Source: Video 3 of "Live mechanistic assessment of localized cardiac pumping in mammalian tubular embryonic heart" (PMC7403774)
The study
The authors use 4D optical coherence tomography (OCT) on live, cultured wild-type CD-1 mouse embryos at embryonic day 9.25, when the heart is a valveless tube. In selected heart regions they measure the lumen area and blood flow over the heartbeat and test how wall movement and flow relate.

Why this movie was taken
It is the recording for the left ventricle region. Nothing is labelled or stained. Grey is OCT structural signal (tissue scattering); overlaid colour is Doppler OCT signal from moving blood, which measures velocity along the imaging beam. The text available gives no colour key, so which hue means which direction is unsure. Single view; the heartbeat is reconstructed by synchronising data after acquisition, at an equivalent 100 volumes per second. The printed clock runs from 0 to 0.620 s; images may be repeated in the file. Scale bar 120 µm.

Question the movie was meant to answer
How do the ventricle wall and lumen move during the heartbeat, and when and in which direction does blood flow there?

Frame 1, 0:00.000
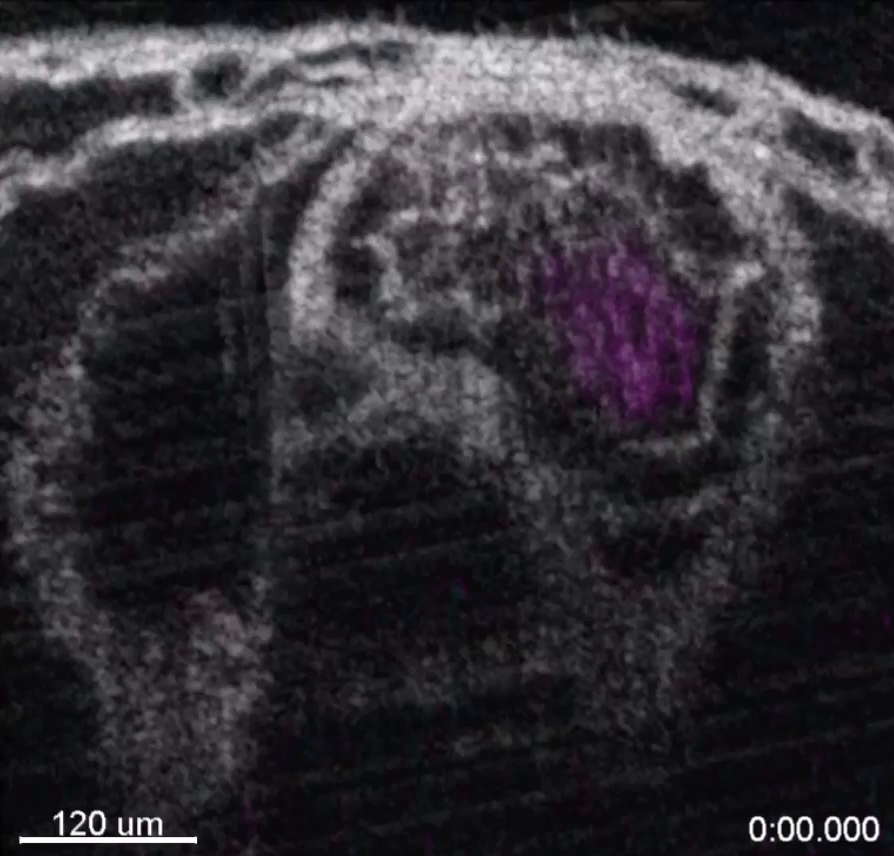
This is the left ventricle region of a mouse heart at embryonic day 9.25, still a looped tube without valves. Its wall has two cell layers: contractile myocardium, seen here as the thick, scattering outer arc, and thin endocardium, seen as the fine inner contour. The dark gap between them is probably cardiac jelly, a hydrated matrix that in other embryonic hearts helps a thin muscle layer close down the lumen. The uneven endocardial outline may reflect early trabeculation, and the grainy lumen contents are probably circulating primitive erythroblasts. The dark space beside the myocardium is likely the pericardial cavity.

In such hearts, a conducted wave of contraction normally moves blood from the atrium through the ventricle to the outflow tract. Without valves, direction depends on the timing of contraction and on pressure in neighbouring segments. The experiment asks whether this wall drives flow by its own squeezing, or is filled and emptied by its neighbours.

At clock zero the lumen is open, and blood is moving through one side of it: the Doppler signal is confined there, with a single sign. Elsewhere blood may be slow or crossing the beam, which Doppler would miss. One frame cannot say whether this is filling or ejection.

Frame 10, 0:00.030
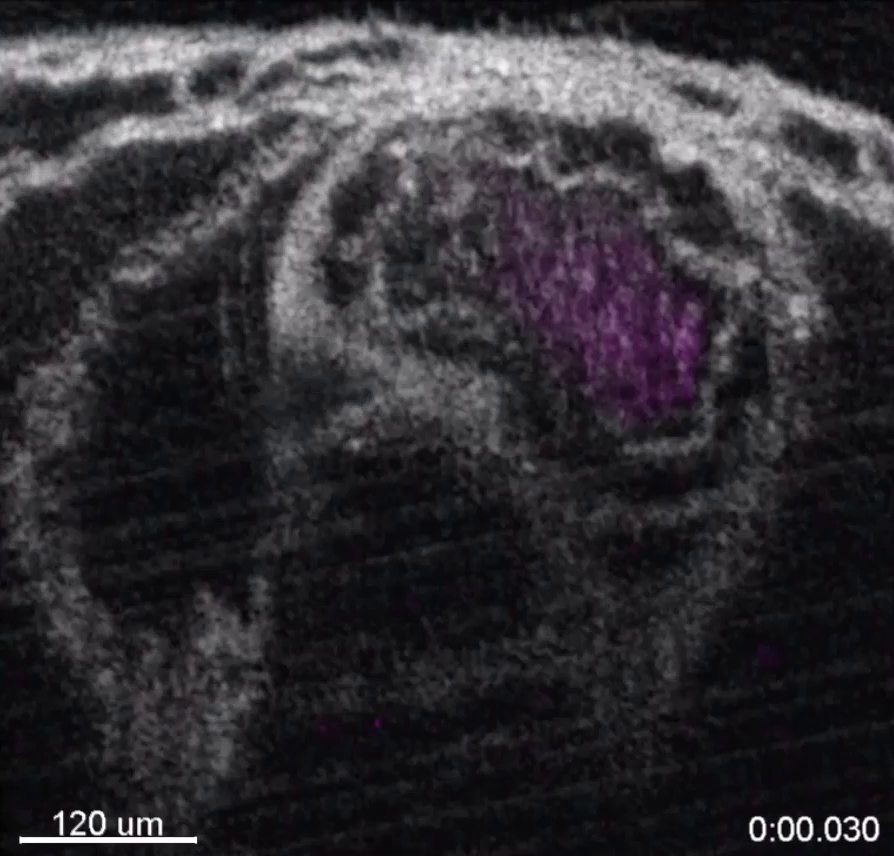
The ventricle is most likely filling. Over 30 ms the free myocardial arc beside the pericardial space moves steadily outward, by roughly 10-15 µm, and the endocardium behind it shifts slightly the same way. Meanwhile the Doppler region spreads from its original side toward the middle of the lumen and the overlying body wall, without changing sign. Blood moving while the wall widens fits inflow better than ejection by this segment's own squeeze, which should draw the wall inward.

The myocardium is probably relaxing, or being stretched by blood pushed from upstream, perhaps by the atrium; this view does not show the source. The opposite side of the endocardium barely moves, so the expansion is uneven. The larger Doppler area means more of the blood is now moving fast enough along the beam to be detected, not necessarily that peak speed has risen. Tissue sliding through this single plane could mimic some of the widening.

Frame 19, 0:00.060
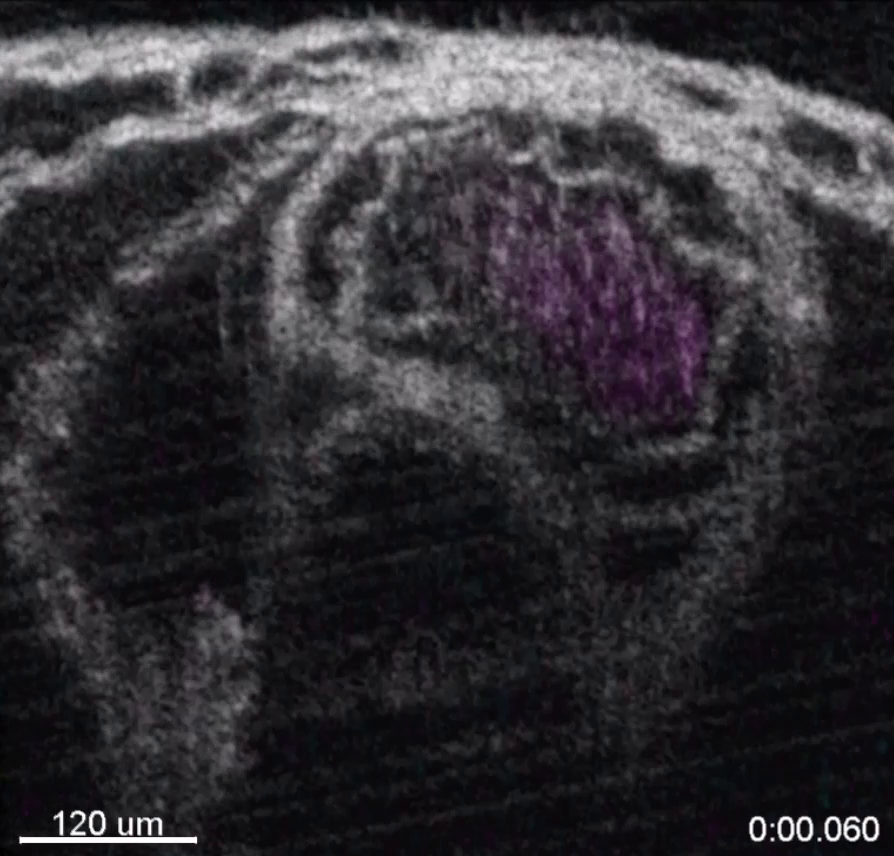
The ventricle keeps filling, but the expansion now happens mainly inside the wall. The outer face of the free myocardial arc has nearly stopped moving, while the endocardium beneath it shifts outward by roughly 10-15 µm, opening the lumen on that side. The myocardium thins as well, from a broad band to a narrower one. Thinning as the lumen widens is what a relaxing muscle layer should do: its volume is nearly fixed, so stretching around a larger circumference makes it thinner. Tilt of the wall through this plane could add to the effect.

The endocardium and myocardium now look more distinct, with jelly still between them, so the inner layer is probably being pushed out by blood rather than pulled directly by muscle.

Blood still moves with the same sign, and its signal edges further toward the mid-lumen but looks weaker. Inflow is probably slowing or turning across the beam. Unchanged sign during widening supports the filling reading.

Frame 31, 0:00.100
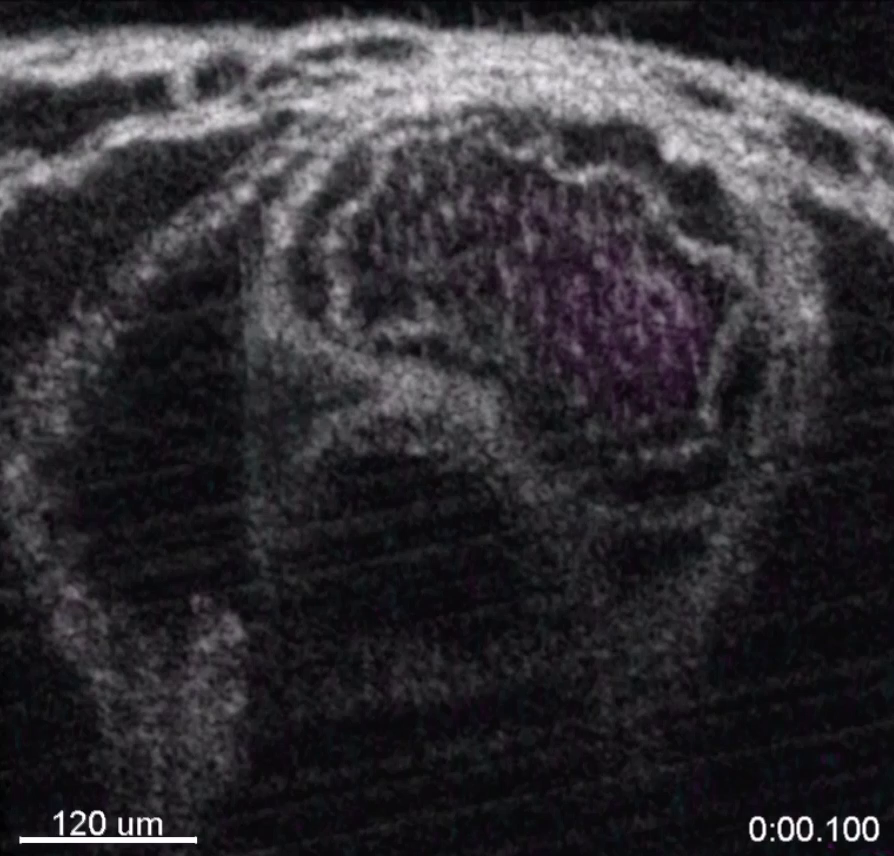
The ventricle is still filling, but blood movement along the beam is losing strength: the inner lining keeps spreading outward while the Doppler signal dies down. On the free side the endocardium advances roughly 11-15 µm toward the myocardium, which itself moves out by less, so the jelly between them narrows slightly. The endocardial contour, kinked earlier, opens into a smoother curve. The lining is probably unfolding as blood pushes it out, which would let the lumen gain area with little stretch of the endothelial cells.

The Doppler signal keeps its sign but falls to about two thirds of its strength at 0.060 s and draws back from mid-lumen to its original side. Blood is therefore probably decelerating as the pressure difference that drove it in runs down, although a turn across the beam would look similar. The free side, formerly dark, now shows grainy scattering, likely blood cells that have entered or slowed there. The wall shows no inward movement and the flow no reversal, so ejection has not visibly begun.

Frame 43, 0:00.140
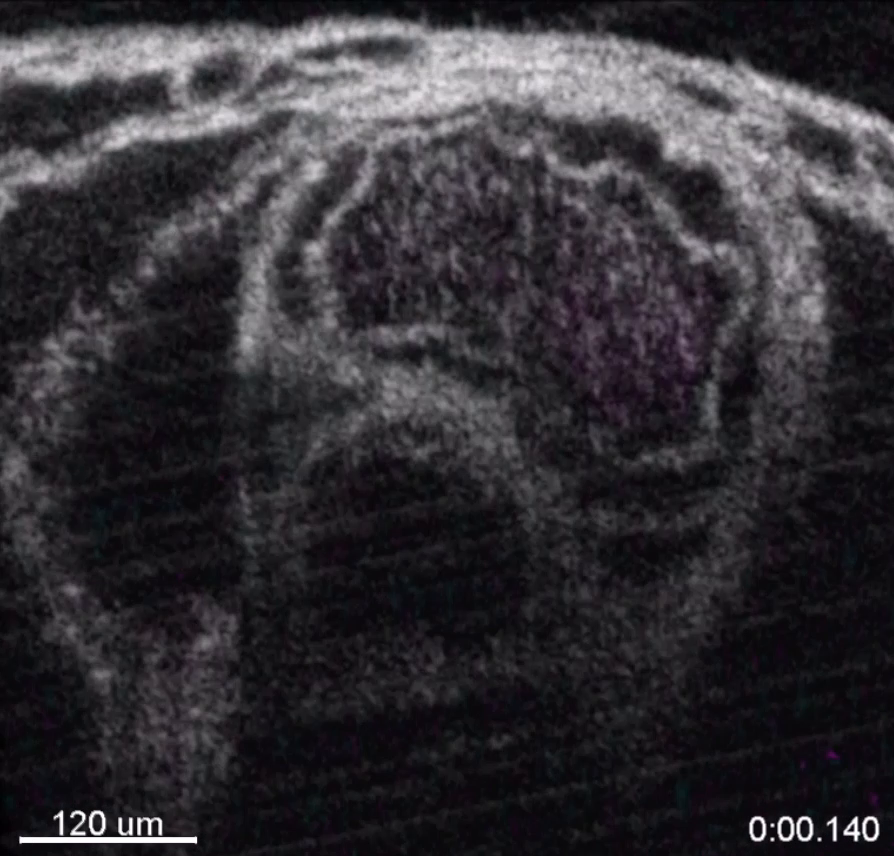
The ventricle is still filling and its wall is still yielding. On the free side the myocardium and endocardium each move outward by roughly another 5-10 µm, nearly in step. The jelly gap therefore persists instead of being squeezed further. The lining there is becoming taut and smooth, while the opposite side moves far less, perhaps because the adjoining body wall limits its expansion.

The Doppler signal keeps its sign but weakens and shrinks further toward that fixed side. A lumen that widens must receive blood from somewhere, so fading Doppler cannot mean inflow has stopped: blood is probably arriving more slowly, or turning across the beam toward the expanding side. Grainy scattering now fills nearly the whole lumen, consistent with blood cells spreading into the new space. With no sign of squeezing, the ventricle still behaves as a compliant, relaxed chamber, though tissue sliding through the plane could exaggerate the growth.

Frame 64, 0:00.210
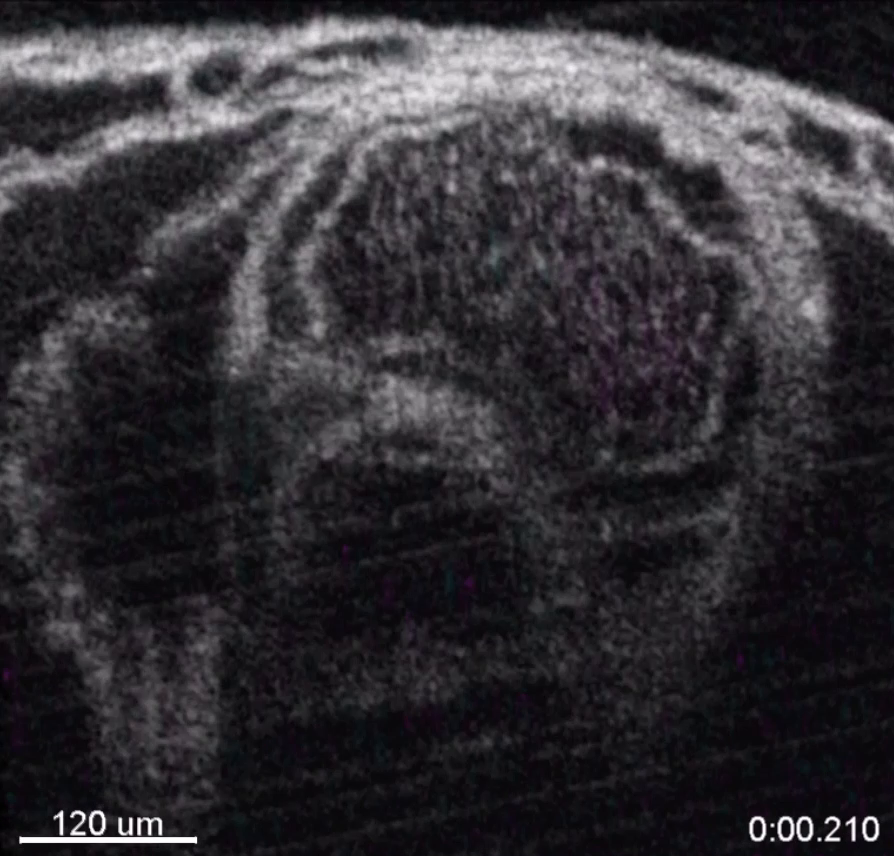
The ventricle keeps widening slowly while its detectable inflow fades to a minimum, a slow-filling stage resembling mid-diastole. On the free side, myocardium and endocardium drift outward by roughly 5-10 µm in 70 ms, a lower rate than before. The jelly gap stays open and the muscle remains a thin band, so this segment still shows no active squeeze.

The Doppler signal holds on the fixed side at first, then fades to a faint remnant of the same sign, roughly a tenth of its early peak. With expansion also slowing, falling inflow now explains the fading better than blood turning across the beam. Driving pressure is probably close to balanced with the neighbouring segments. A trace of opposite sign appears mid-lumen at the end, too weak to call reversal; it could be slow swirling or noise.

The thin wall enclosing the presumed pericardial space buckles, dipping away from the body wall by roughly 20-25 µm. The space inside it stays dark, with no blood scattering or Doppler signal, so this is more likely the pericardial wall yielding as the ventricle displaces fluid than another heart segment filling.

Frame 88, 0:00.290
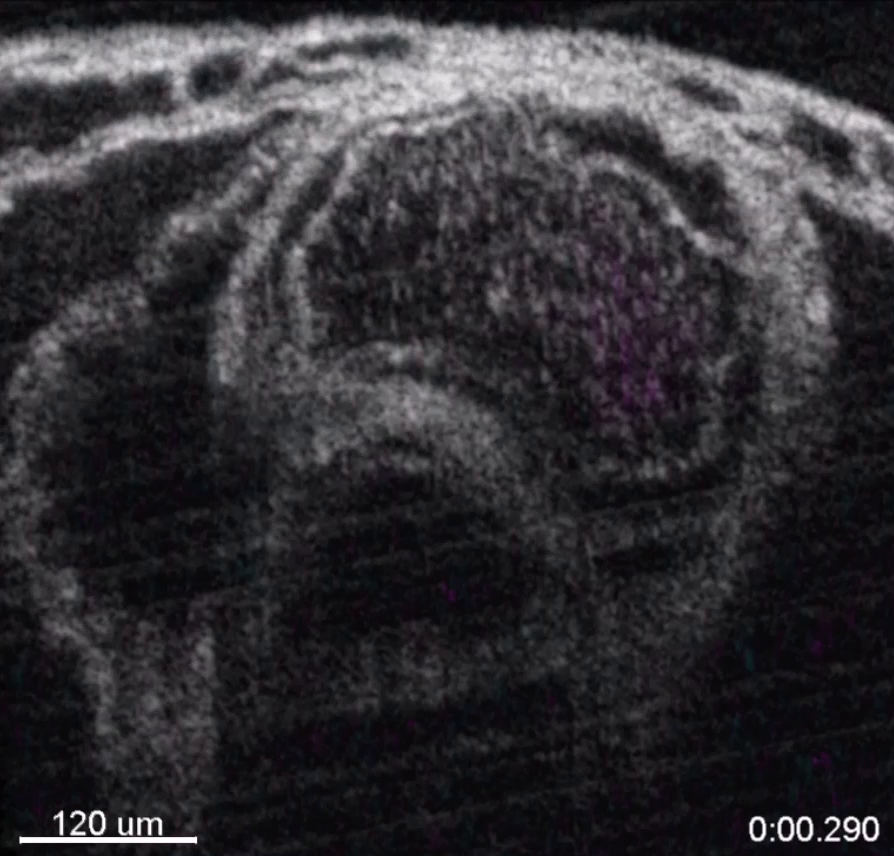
The ventricle goes on filling, but slowly. Over 80 ms the free-side endocardium creeps outward by roughly 5 µm and the myocardium by only 1-4 µm, with the jelly gap still open, and the lining loses its remaining kink and straightens. The muscle therefore shows no sign of contracting and is probably still being stretched passively by incoming blood. The fixed side hardly moves.

The Doppler signal stays weak on the fixed side with the same sign throughout, so a trickle of inflow persists, and it strengthens in the last image to more than anything in the preceding 70 ms. That could be a fresh push from upstream, such as atrial contraction, but one image cannot establish it. The opposite-sign trace has vanished, so it was not the start of reversal.

The buckle in the thin pericardial wall shifts toward the ventricle, and the wall it has passed returns toward the body wall. The wall is probably refolding around displaced fluid as the ventricle widens, though motion through the plane could look the same.

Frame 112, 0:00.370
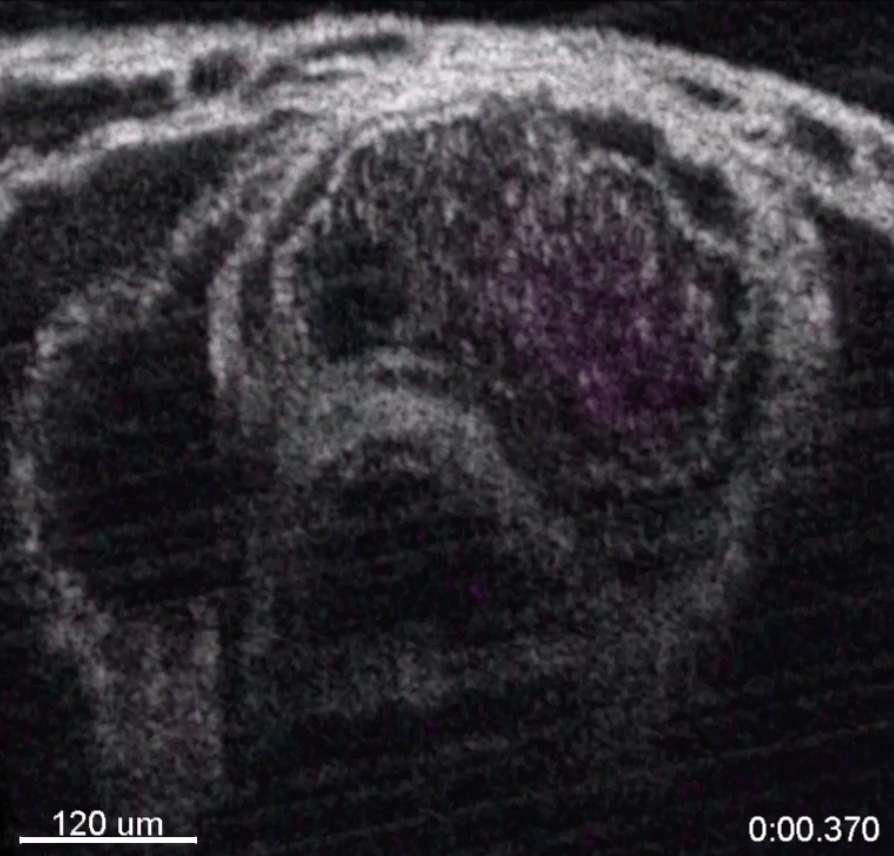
The ventricle receives a second push of blood, probably from atrial contraction upstream. The Doppler signal, with its earlier sign, roughly triples and spreads steadily from the fixed side to mid-lumen, so the slight rise at 0.290 s was probably its start. Meanwhile the free endocardium moves outward by roughly another 9 µm and the myocardium by up to as much, and the jelly gap stays open. Flow that accelerates while this wall still yields is being driven from elsewhere, not by the ventricle's own squeeze.

Beside the free endocardium, the grainy scattering thins into a dark pocket, with a faint opposite-sign tint at the end. Blood may be turning along the loop and streaming back there, as fast motion can wash out OCT signal, but a cell-poor pocket is also possible. The tint is too weak to call reversal.

The buckle in the pericardial wall continues toward the ventricle, which fits fluid being displaced by the widening heart. It shows no flow of its own, so it offers no sign of the source of this push.

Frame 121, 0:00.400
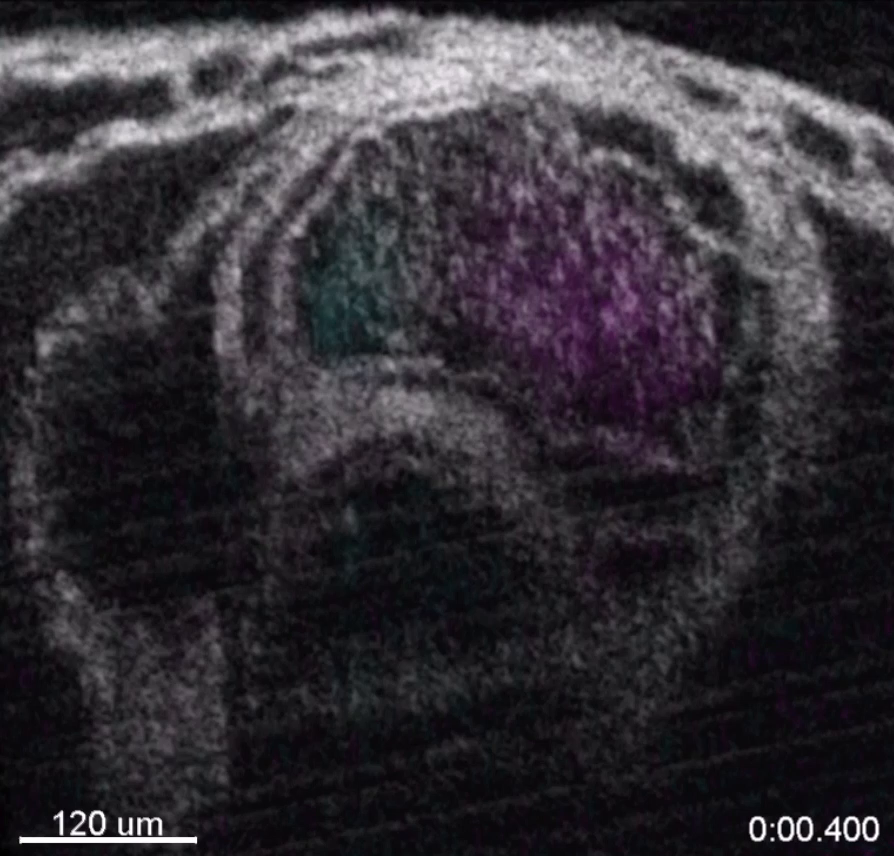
The ventricle now carries two opposed streams at once, and its inflow end has probably begun to contract. From about 0.380 s the endocardial floor at the deep end of the fixed side, where inflow enters, rises by roughly 15 µm, with the outer layer beneath it rising less. In vertebrate embryonic hearts the ventricular contraction wave starts at the inflow (PMC6463132). The free wall has only stopped expanding, so the squeeze is local, though motion through the plane could contribute.

The inflow signal doubles over the interval, most of it as this floor rises, so the proximal squeeze probably adds to the upstream push. The faint tint beside the free endocardium grows into a distinct opposite-sign stream, probably blood that has turned within the looped tube. A band with little Doppler signal separates the two, as expected where blood turns across the beam or slows. Because the inflow persists, this is not a reversal of it. The return stream may be passing toward the outlet or recirculating; one plane cannot tell.

Grainy scattering returns to the dark pocket as its flow speeds up, which favours arriving blood cells over signal washout.

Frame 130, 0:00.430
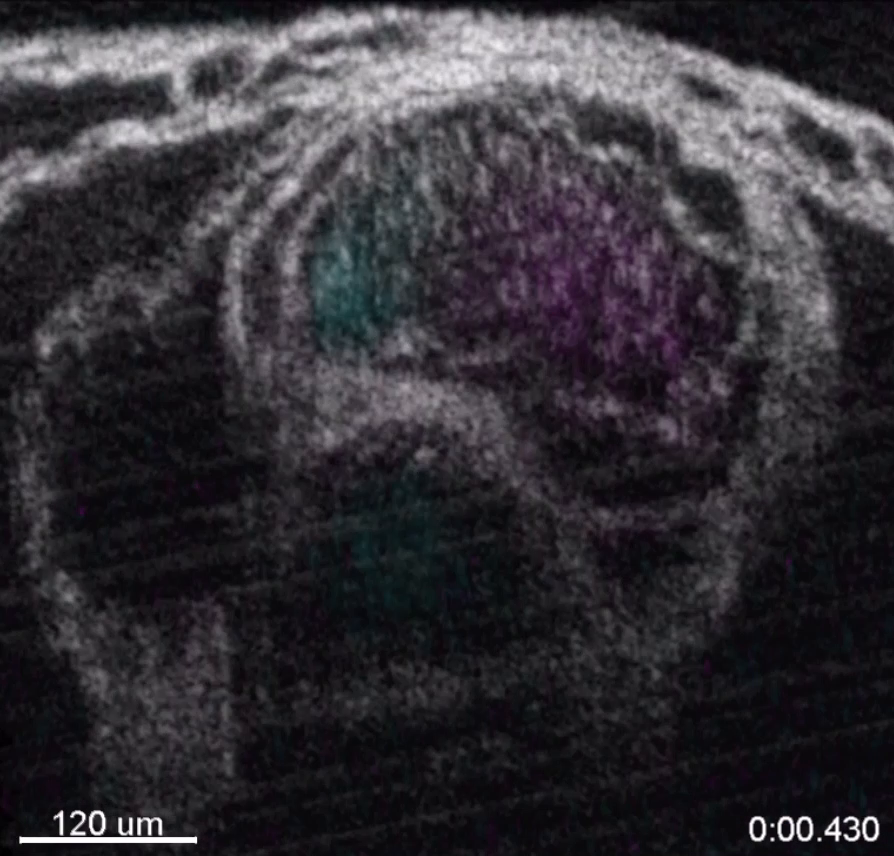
Contraction of the ventricle spreads from its inflow end toward the free wall. The endocardial floor at the deep end of the fixed side rises into the lumen by roughly another 25 µm, and near the body wall the lining becomes scalloped around rounder jelly pockets. On the free side the deeper part of the myocardium now moves inward by roughly 5-8 µm and its endocardium follows, while the part nearest the body wall has not yet moved. A lining that unfolded during filling would be expected to buckle this way as the muscle shortens, though tissue motion through the plane could contribute.

The two streams now diverge: inflow peaks near 0.410 s, then weakens and shrinks by the end, while the free-side stream strengthens. Blood squeezed from the narrowing inflow limb is probably being pushed round the loop as the upstream push wanes, making that stream more likely outflow than recirculation, although its exit is out of view.

Faint signal of the same sign grows beneath the inner curvature; it may be flow in a deeper segment, fluid moving outside the tube, or Doppler carry-over from the blood above.

